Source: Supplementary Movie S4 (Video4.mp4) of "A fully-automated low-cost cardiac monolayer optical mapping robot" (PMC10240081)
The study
The authors build a robot that handles fluids, electrically stimulates and optically maps cultured heart-cell monolayers in 35 mm dishes inside a 37°C incubator, with four cameras recording one column of four dishes at once.

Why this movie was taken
It is part of a test of the system on human cells. The monolayers are cardiomyocytes differentiated from wild-type ESI-17 human embryonic stem cells, 4 to 6 days after seeding, loaded with the synthetic voltage-sensitive dye FluoVolt (brighter when the membrane depolarises) and bathed in modified Tyrode's solution. Each disc is one monolayer in false colour; no colour key is printed, but dark red to yellow-white probably means low to high normalised fluorescence. Top row: four dishes paced at 1 Hz; the black box with a pulse symbol marks the stimulation site at the right side. Bottom row: spontaneous condition, no pacing; it is probably the same four dishes. Recorded at 400 frames per second; no clock is printed and playback speed is not stated. Scale arrow 30 mm.

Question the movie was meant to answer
How does the membrane voltage signal change over space and time in each monolayer, with and without pacing?

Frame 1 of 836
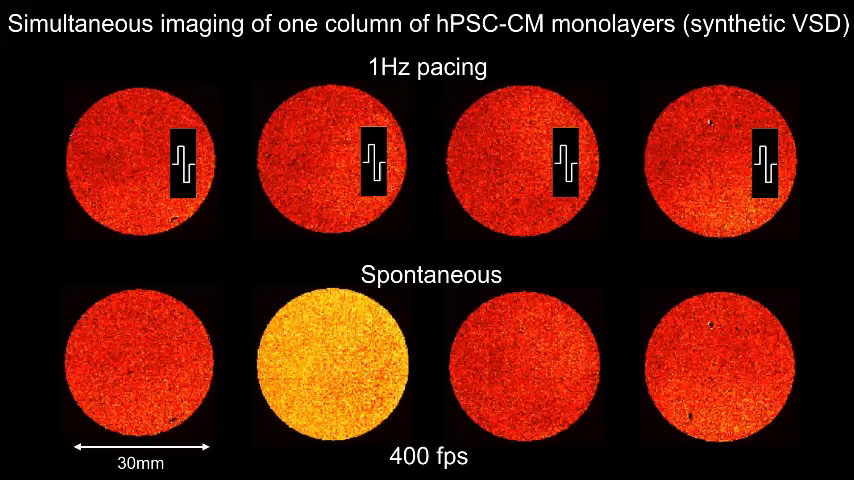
Each disc is a sheet of human stem-cell-derived cardiomyocytes that should behave as one electrical tissue. In such cells, sodium channels drive the fast upstroke, L-type calcium current sustains the plateau and potassium currents repolarise the membrane. Gap junctions pass depolarising current to resting neighbours, so a beat spreads as a wave. These cells are typically immature, with little of the inward-rectifier current that holds adult ventricular cells at rest, so they can drift to threshold and fire unprompted. The experiment asks where beats start and how they spread when an electrode at one side imposes 1 Hz, compared with when the sheet sets its own rhythm.

At this moment the four paced sheets are mostly at low FluoVolt signal, so their cells are probably in diastole, between beats. The slightly higher signal toward the stimulated side or lower rim in some dishes could be residual depolarisation or merely uneven normalisation. Three unpaced sheets also look polarised, but the second is high from edge to edge: its cells are depolarised together, probably in the plateau of a spontaneous action potential whose wavefront has already crossed the dish. The unpaced sheets are therefore at different phases, as expected of separate tissues with independent pacemaking.

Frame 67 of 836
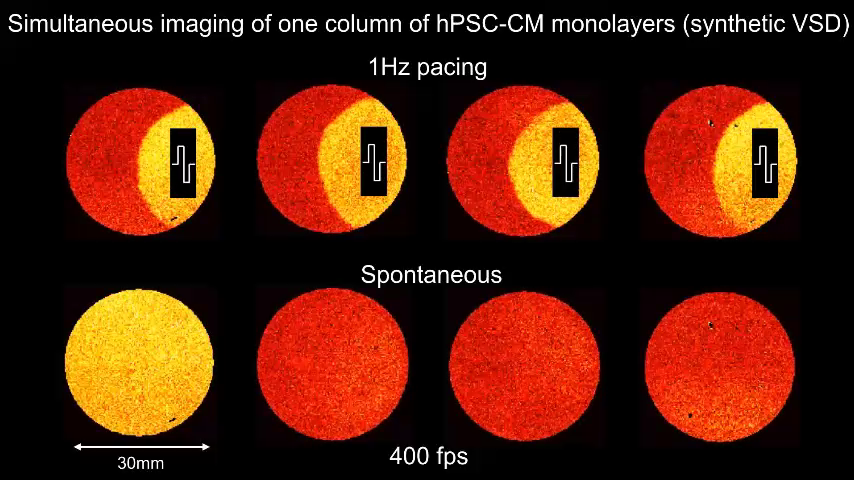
All four paced sheets have now been captured by the stimulus. Cells beside the electrode fire first, and a sharp, curved front of high FluoVolt signal moves to about mid-dish, still low ahead of it. Inward current in each newly excited cell, mainly sodium, probably passes through gap junctions and brings the next cell to threshold. The similar fronts suggest comparable excitability and coupling. The faint lower-rim gradient in the fourth dish persists before its beat, favouring uneven baseline over residual depolarisation.

The first unpaced sheet starts its own beat at the lower-left rim; about 30 movie frames later a separate patch fires at the upper rim, well ahead of the first wave, and the two regions merge until the whole sheet is depolarised. The second patch is probably another pacemaker, though conduction around an unseen rim is possible. Merging fronts normally extinguish each other in refractory tissue.

The second sheet repolarises more gradually, with a small patch left of centre last, perhaps where action potentials last longest. The other two remain in diastole.

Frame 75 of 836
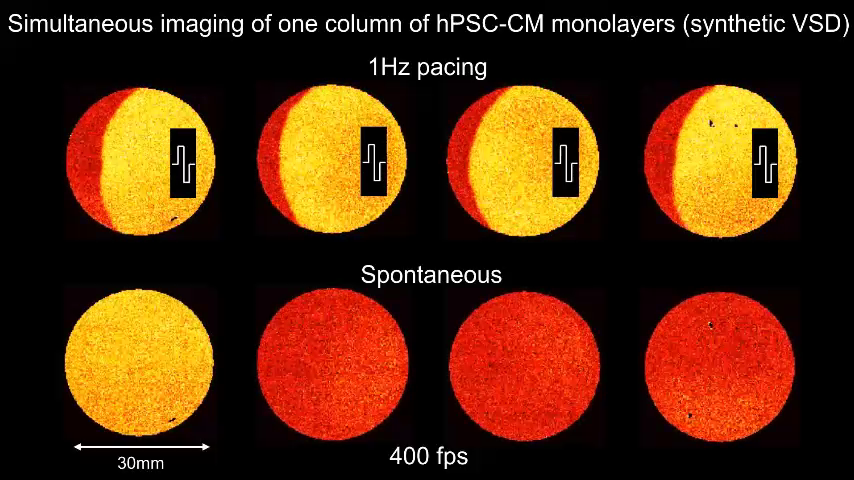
The paced beat is crossing all four sheets without breaking, so cells along the whole front are excitable and well coupled. Each front advances about 8 to 9 mm in fairly even steps, leaving only a crescent opposite the electrode in diastole. The steadiness suggests uniform conduction; absolute velocity cannot yet be read because playback speed is not given. The front also flattens as it spreads. In excitable tissue, a less convex front generally loses less current to the resting cells ahead, though here this brings no obvious acceleration.

Behind the front, cells stay depolarised, probably on an inward calcium current plateau. Signal near the electrode in the second sheet is lower than elsewhere, but it has been so since its upstroke and is also raised at rest, so this is probably a compressed normalised range rather than early repolarisation.

The first unpaced sheet dims slightly and nearly uniformly, probably the plateau's slow decline as potassium currents begin to outweigh calcium entry. The other three show no new beat, so their timing is independent.

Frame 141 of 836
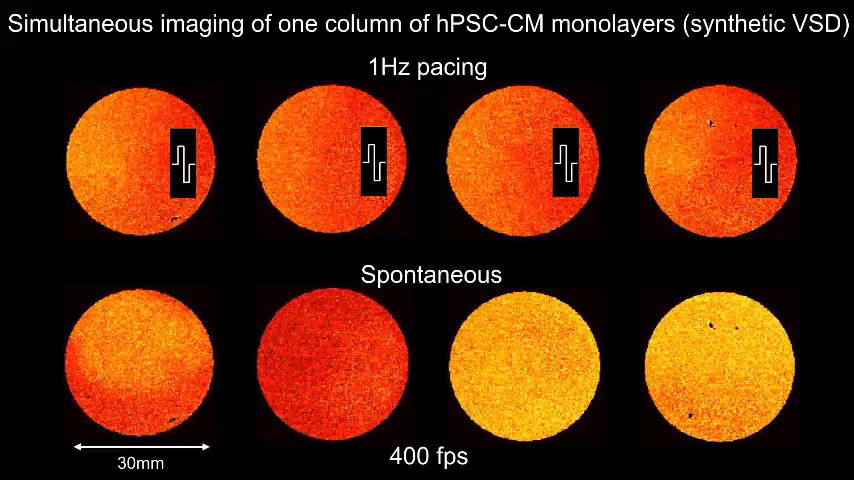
The paced sheets finish activating and begin to recover in roughly the order they fired. Their last resting crescents depolarise, the plateau fades slowly, and FluoVolt signal then falls first at the stimulated side while the far side stays higher. Recovery is a broad gradient, unlike the sharp excitation front, because each cell repolarises slowly as potassium currents, probably led by hERG channels, overtake waning calcium current.

The third and fourth unpaced sheets each fire from one focus at the left rim, and a single front sweeps to the opposite edge. The third sheet's front covers about 1 mm per movie frame, slightly below the paced 1.1. The fourth's covers only about 0.8, and about 0.7 through its upper third, so local excitability or coupling is probably lower there than along the paced paths. Both sheets are now in plateau. A rim pacemaker is likely, since edge cells lose current to fewer neighbours.

The first unpaced sheet recovers first along its lower rim, with the centre and upper region last. The lower right fired about as late as the upper left yet recovers nearly 30 frames sooner, so action potential duration, not just activation order, sets this pattern. The second remains in diastole.

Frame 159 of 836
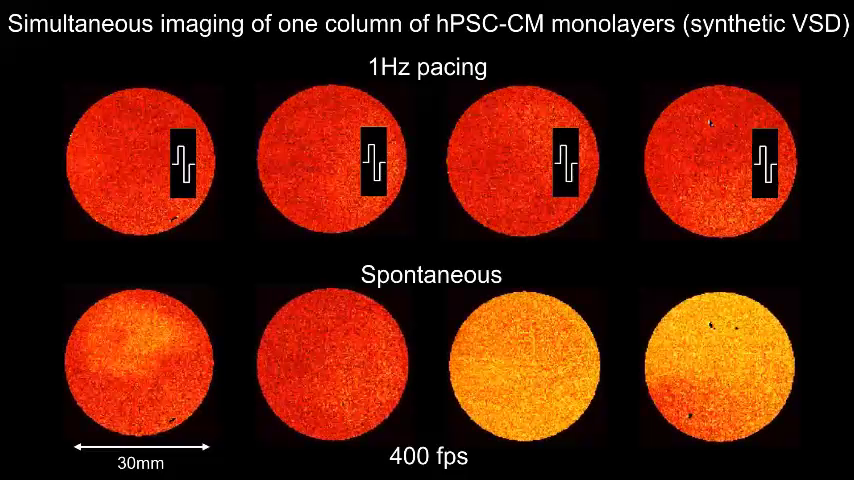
The paced sheets complete repolarisation and return to diastole. In the first and fourth, a patch toward the far side recovers last, slightly inside the rim in the fourth; the second and third recover more evenly. A faint elevation then remains on the stimulated side or lower rim, where cells recovered early, so the similar gradient in the first frame was probably uneven baseline.

The first unpaced sheet still holds a shrinking depolarised island at upper centre. Its cells have stayed depolarised for more movie frames than the paced sheets needed, about 100 to 120 against 70 to 80, so if both rows play at the same rate, its action potential lasts longer. Slower spontaneous beating could contribute, since longer diastole usually lengthens the next action potential.

The fourth unpaced sheet starts recovering at its lower left while the upper left stays in plateau. Activation from the left rim alone does not predict this split, so lower-left cells probably have shorter action potentials. The third sheet's plateau declines almost uniformly; the second remains in diastole.

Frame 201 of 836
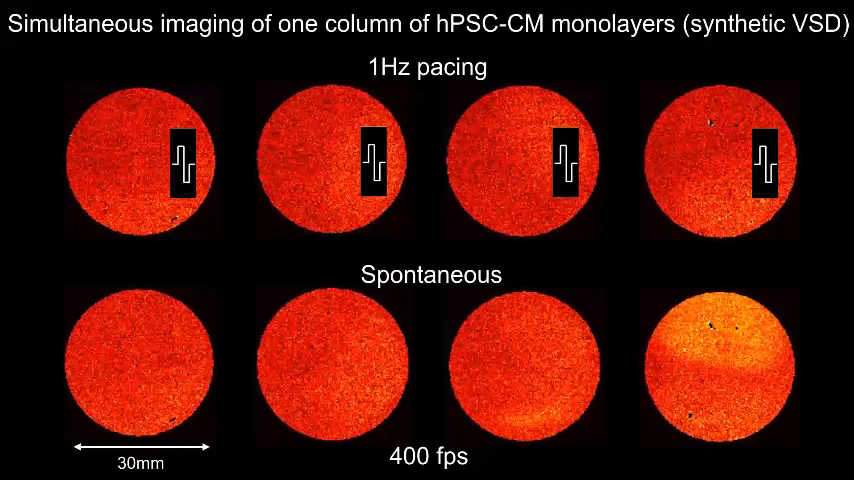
The unpaced sheets now show that recovery does not simply follow excitation. In the third, the front crossed from left to right, but repolarisation starts at the upper left and ends at a strip by the lower rim, so the lower cells probably have longer action potentials. The fourth is more extreme: recovery spreads across its lower half, then creeps near mid-dish at about 0.2 mm per movie frame, roughly a quarter of its excitation speed, while the upper half stays depolarised and slowly fades. A boundary this slow looks less like a travelling wave than two regions with different action potential durations, perhaps from different potassium or calcium currents. The paced fourth dish showed no such split; if it is the same sheet, slow beating may exaggerate the difference, as prolonged action potentials often do.

The first unpaced sheet loses its last island and reaches diastole. In the second, the faintly higher right side does not change and is probably baseline, whereas cells along the left rim have begun a slow rise that looks like diastolic depolarisation. The paced sheets remain at rest awaiting the next stimulus.

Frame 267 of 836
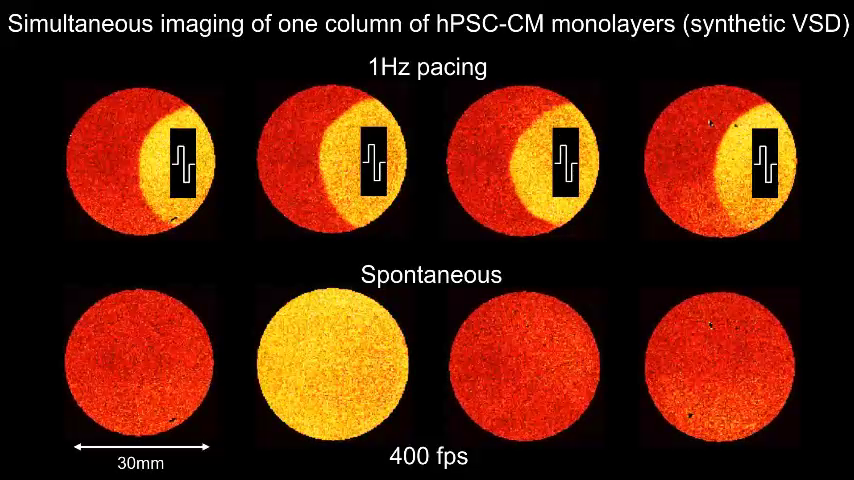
The second paced beat shows that every sheet has recovered enough to be captured again. Cells fire beside the electrode, and a curved front of high FluoVolt signal reaches mid-dish, almost matching frame 67. Those 200 movie frames should span one 1 Hz cycle, making each about 5 ms. The paced front therefore travels at roughly 0.2 m/s, provided playback is uniform.

The second unpaced sheet fires from a single focus at its left rim, and one front crosses to the opposite edge, leaving the whole sheet in early plateau. The cells that fire first had been brightening slowly for about 80 frames, by roughly a tenth of the action potential signal, while the rest of the sheet rose only about 2% and the bright right side stayed level. This is the signature of pacemaker diastolic depolarisation at the left rim. At least 260 frames separate its beats, so if both rows share a time base, it beats more slowly than 1 Hz.

The upper half of the fourth unpaced sheet finally repolarises, breaking into fading patches rather than being swept by a front, which supports regionally prolonged action potentials. The third loses its last strip.

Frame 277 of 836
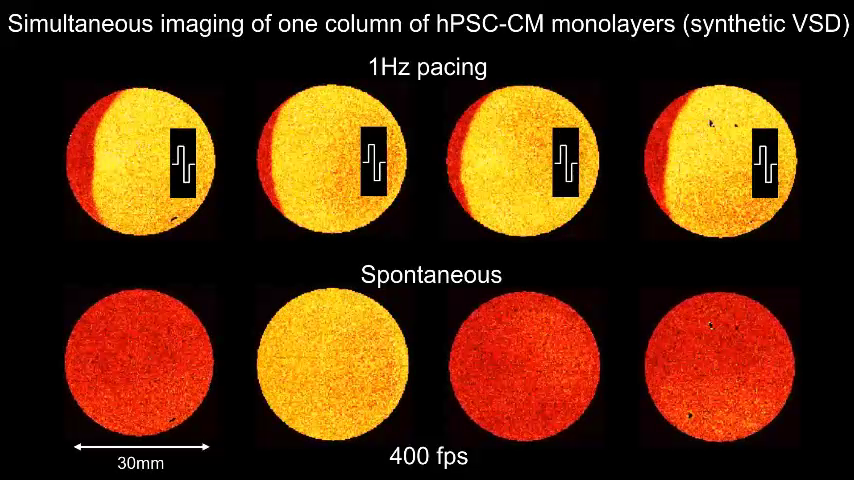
The second paced beat conducts as reliably as the first: all four fronts advance about 10 mm in 10 movie frames, roughly 1 mm per frame as before, and leave only a crescent of diastolic cells opposite the electrode. The close repetition suggests that sodium channels and gap-junction coupling have recovered enough by the next stimulus, with no conduction slowing at 1 Hz.

Behind the fronts, FluoVolt signal is lower around the electrode in the second sheet and across the lower part of the fourth. Both areas are low from their upstroke, then hold level, and both look raised at rest. Their cells are therefore probably in an ordinary early plateau, seen through a compressed normalised range, rather than already recovering.

The second unpaced sheet's plateau declines slowly and almost uniformly, while the other three remain in diastole.

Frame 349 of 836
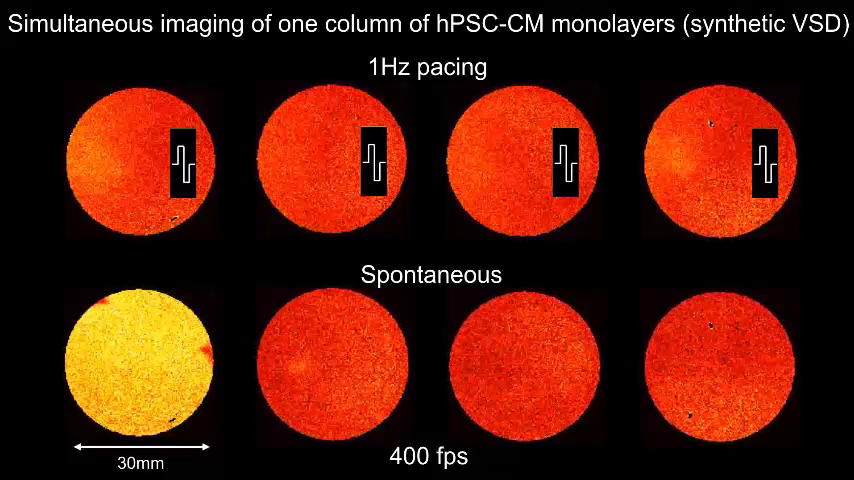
The first unpaced sheet fires again about 290 frames after its last beat, or roughly 1.45 s if both rows share a time base. It repeats its two-site pattern: cells at the lower-left rim start a wave, then a separate patch at the upper rim fires about 23 frames later. The two waves merge, leaving two small notches of resting cells at the rim where they meet. Before firing, both sites brighten slowly while cells between them barely change, as expected if each carries its own diastolic depolarisation. The upper patch also follows sooner than on the first beat, when it lagged by about 30 frames. A hidden wave along the rim would have to outrun the visible front, and a fixed path should give a fixed delay, so a second pacemaker with a slightly shorter period is likelier.

The second unpaced sheet returns to near rest, and the same small patch left of centre recovers last again. This repeat strengthens the case for locally prolonged action potentials.

The paced sheets repolarise from the stimulated side. The first and fourth again keep late patches toward the far side, so their recovery pattern is reproducible between beats. The third and fourth unpaced sheets remain in diastole.

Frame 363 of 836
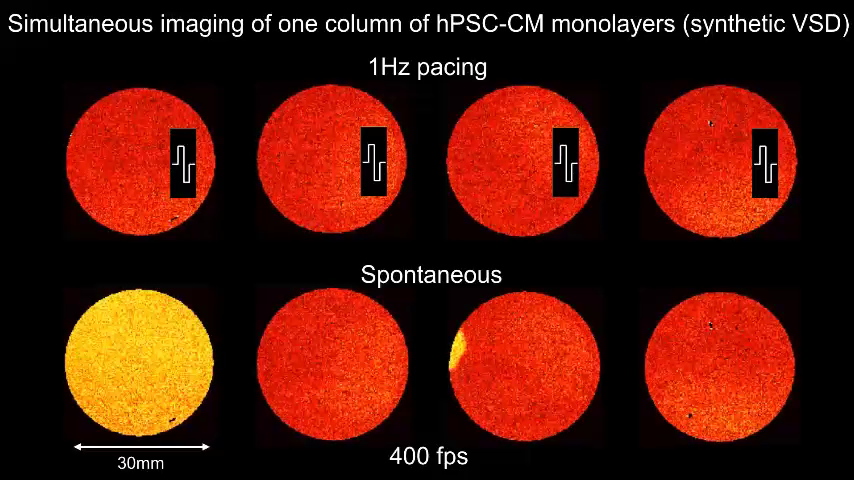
The third unpaced sheet begins its next spontaneous beat. Cells on the left rim, just above mid-height, reach threshold, and within two movie frames the excited patch grows roughly 2 mm inward, again close to 1 mm per frame. The preceding beat also began at the left rim, so this sheet probably has a stable pacemaker there. FluoVolt signal in the first cells to fire creeps up over the preceding 80 or so frames, by roughly a tenth of the action potential signal, while the rest of the sheet hardly changes. Diastolic depolarisation is thus confined to a few millimetres of rim, where a low electrical load may let it reach threshold.

The first unpaced sheet activates its last two rim notches, then settles into a nearly uniform plateau. The second loses its late patch left of centre and joins the fourth at rest.

The paced sheets complete recovery as the far-side patches in the first and fourth fade. Far-side cells were still resting at frame 277, so their action potentials lasted at most about 0.4 s, leaving ample diastole at 1 Hz. The fourth sheet's lower gradient persists under both conditions, supporting uneven baseline.

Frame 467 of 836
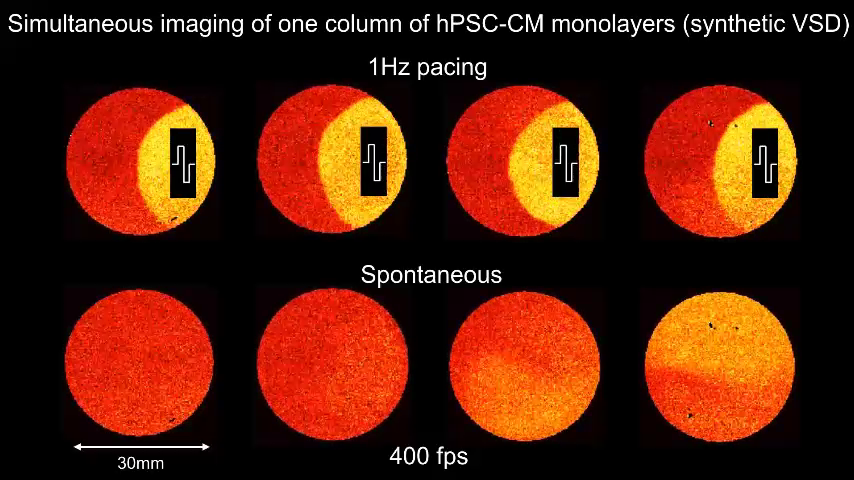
The paced sheets are captured a third time. Their fronts reach mid-dish 200 movie frames after the last comparable moment, again with no slowing, so diastole was long enough for excitability to recover.

The unpaced sheets repeat their own recovery maps. The fourth fires from the lower-left rim, and a single oblique front sweeps to the upper right, slowing through the upper part. Upper-left and lower-right cells therefore depolarise at similar times, yet recovery spreads along the lower half and again slows near mid-dish while the upper half stays in plateau. Activation order contributes something, but this mismatch argues for regional differences in action potential duration, probably from local ion-channel balance or cell maturity.

The third sheet's left-rim wave crosses the dish; its upper cells again recover before the lower ones. The first recovers from the lower rim, with upper-centre cells last. Such repetition favours stable tissue properties over beat-to-beat chance. The second stays in diastole, its faint right-sided elevation again static and without a beat.

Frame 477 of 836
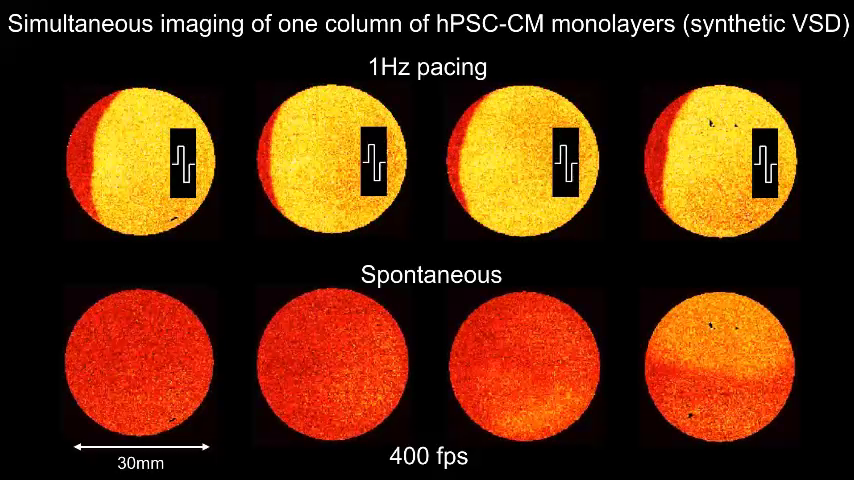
The paced sheets carry their third beat as steadily as the first two. All four fronts advance 10 to 11 mm in 10 movie frames, still roughly 0.2 m/s, leaving only a far-side crescent in diastole.

Behind these fronts, the upper part of the third and lower part of the fourth show lower FluoVolt signal, but from the upstroke onward and with a raised resting level. This is better explained by a compressed normalised range than by an early plateau decline, so it does not show that these regions recover first under pacing.

The unpaced third sheet's late area shrinks toward the lower-right rim. In the fourth, the mid-dish boundary moves only about 2 mm while paced waves travel 10 mm, again arguing against a travelling recovery wave. The depolarised upper half should feed current across gap junctions, yet the lower half does not re-excite; its cells are probably still partly refractory, or the voltage gradient is too shallow. The first and second remain in diastole.

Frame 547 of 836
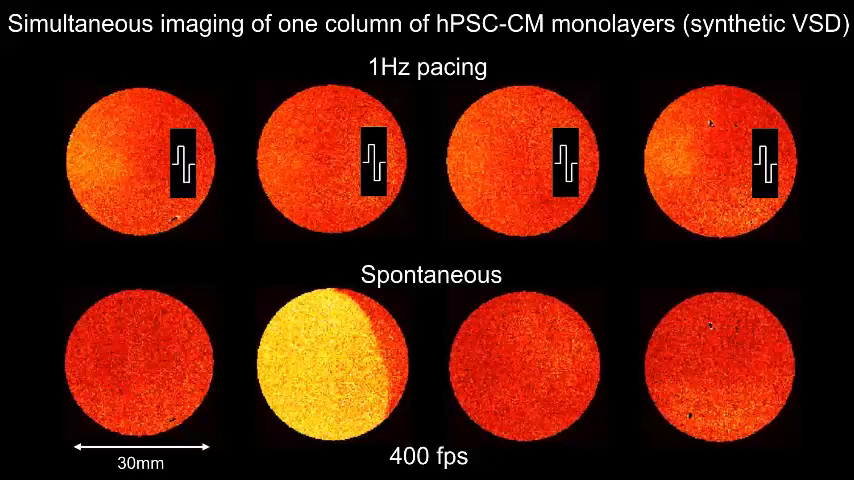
The second unpaced sheet fires again from one left-rim focus, the side that led its previous beat, which supports a stable pacemaker there. Cells at this site again brighten slowly through diastole, by roughly a tenth of the action potential signal, before firing, while the bright right side stays level. The wave speeds up from about 0.85 to 1.15 mm per movie frame as it crosses, while its front broadens. A small, convex front must charge many resting cells with few excited ones, so some acceleration is expected as it flattens. It continues far from the origin, however, and the slower left side is also where action potentials last longest, so that tissue probably conducts less well.

The fourth unpaced sheet's upper region shrinks to an upper-central remnant and repolarises without re-exciting the lower half, so the voltage difference stays harmless here. The third also reaches rest.

The paced sheets hold a slowly declining plateau, then recover much faster from the stimulated side, with late far-side patches again in the first and fourth. This speeding up fits hERG channels, which recover from inactivation as voltage falls and pass more outward current.

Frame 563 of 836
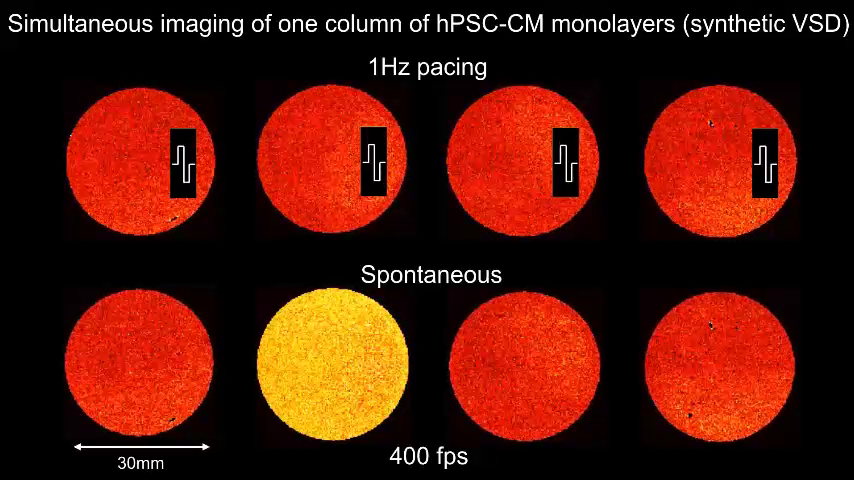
The second unpaced sheet completes its spontaneous beat as its last resting cells, a crescent at the upper-right rim, depolarise within about five movie frames. The whole sheet then holds a nearly uniform early plateau, so the single left-rim wave reached the opposite edge without block. Its previous beat was roughly 290 frames earlier, or about 1.4 to 1.5 s if both rows share a time base. The first unpaced sheet has a similar interval but different phase, so comparable pacemaking does not imply synchrony.

The paced sheets return to diastole. In the first, high FluoVolt signal recedes to the far rim; in the fourth, it shrinks to a patch slightly inside that rim. The rim should have been excited later, so activation order alone cannot explain the fourth sheet's inner patch; locally longer action potentials probably contribute. Repolarised neighbours may also draw current from the patch and hasten its recovery.

The other unpaced sheets remain at rest, with stable faint gradients that still favour uneven baseline.

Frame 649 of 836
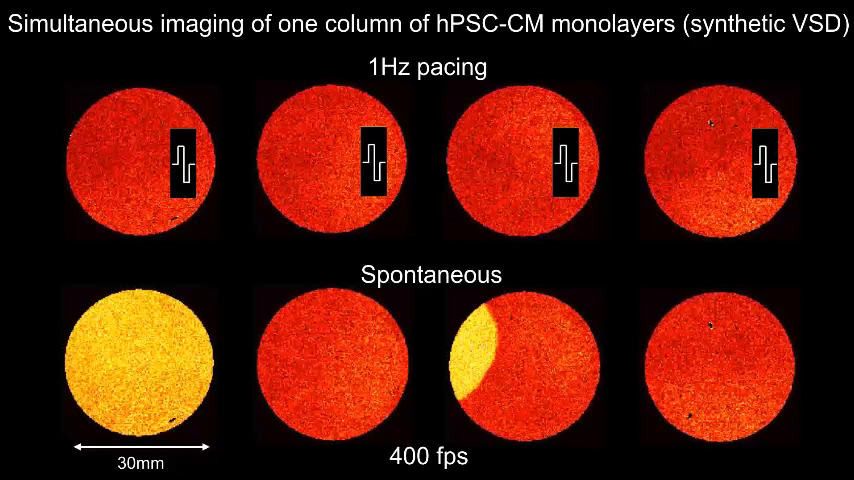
The first unpaced sheet beats a third time in its two-site pattern, with the lower-left rim leading about 287 frames (1.4 s) after its last beat. The upper-rim patch now follows after only about 15 frames, against 23 and 30 on the two earlier beats, and the merged waves depolarise the whole sheet into early plateau. I suggested a second pacemaker with a shorter period, and this supports it: the upper site's period is about 7 to 8 frames shorter, so it gains on the lower site at every beat. Each site again brightens slowly before it fires, and a conduction path of fixed delay would not shorten this way.

The second unpaced sheet repolarises slowly, then faster, and the same left-of-centre patch again recovers last. That patch lies on the early-activated side, so its late recovery must come from a longer action potential rather than late arrival of the wave.

The third sheet fires from its usual left-rim site, again about 280 frames after its last beat, and its convex front is already 10 mm inward.

The paced sheets and the fourth unpaced sheet rest throughout.

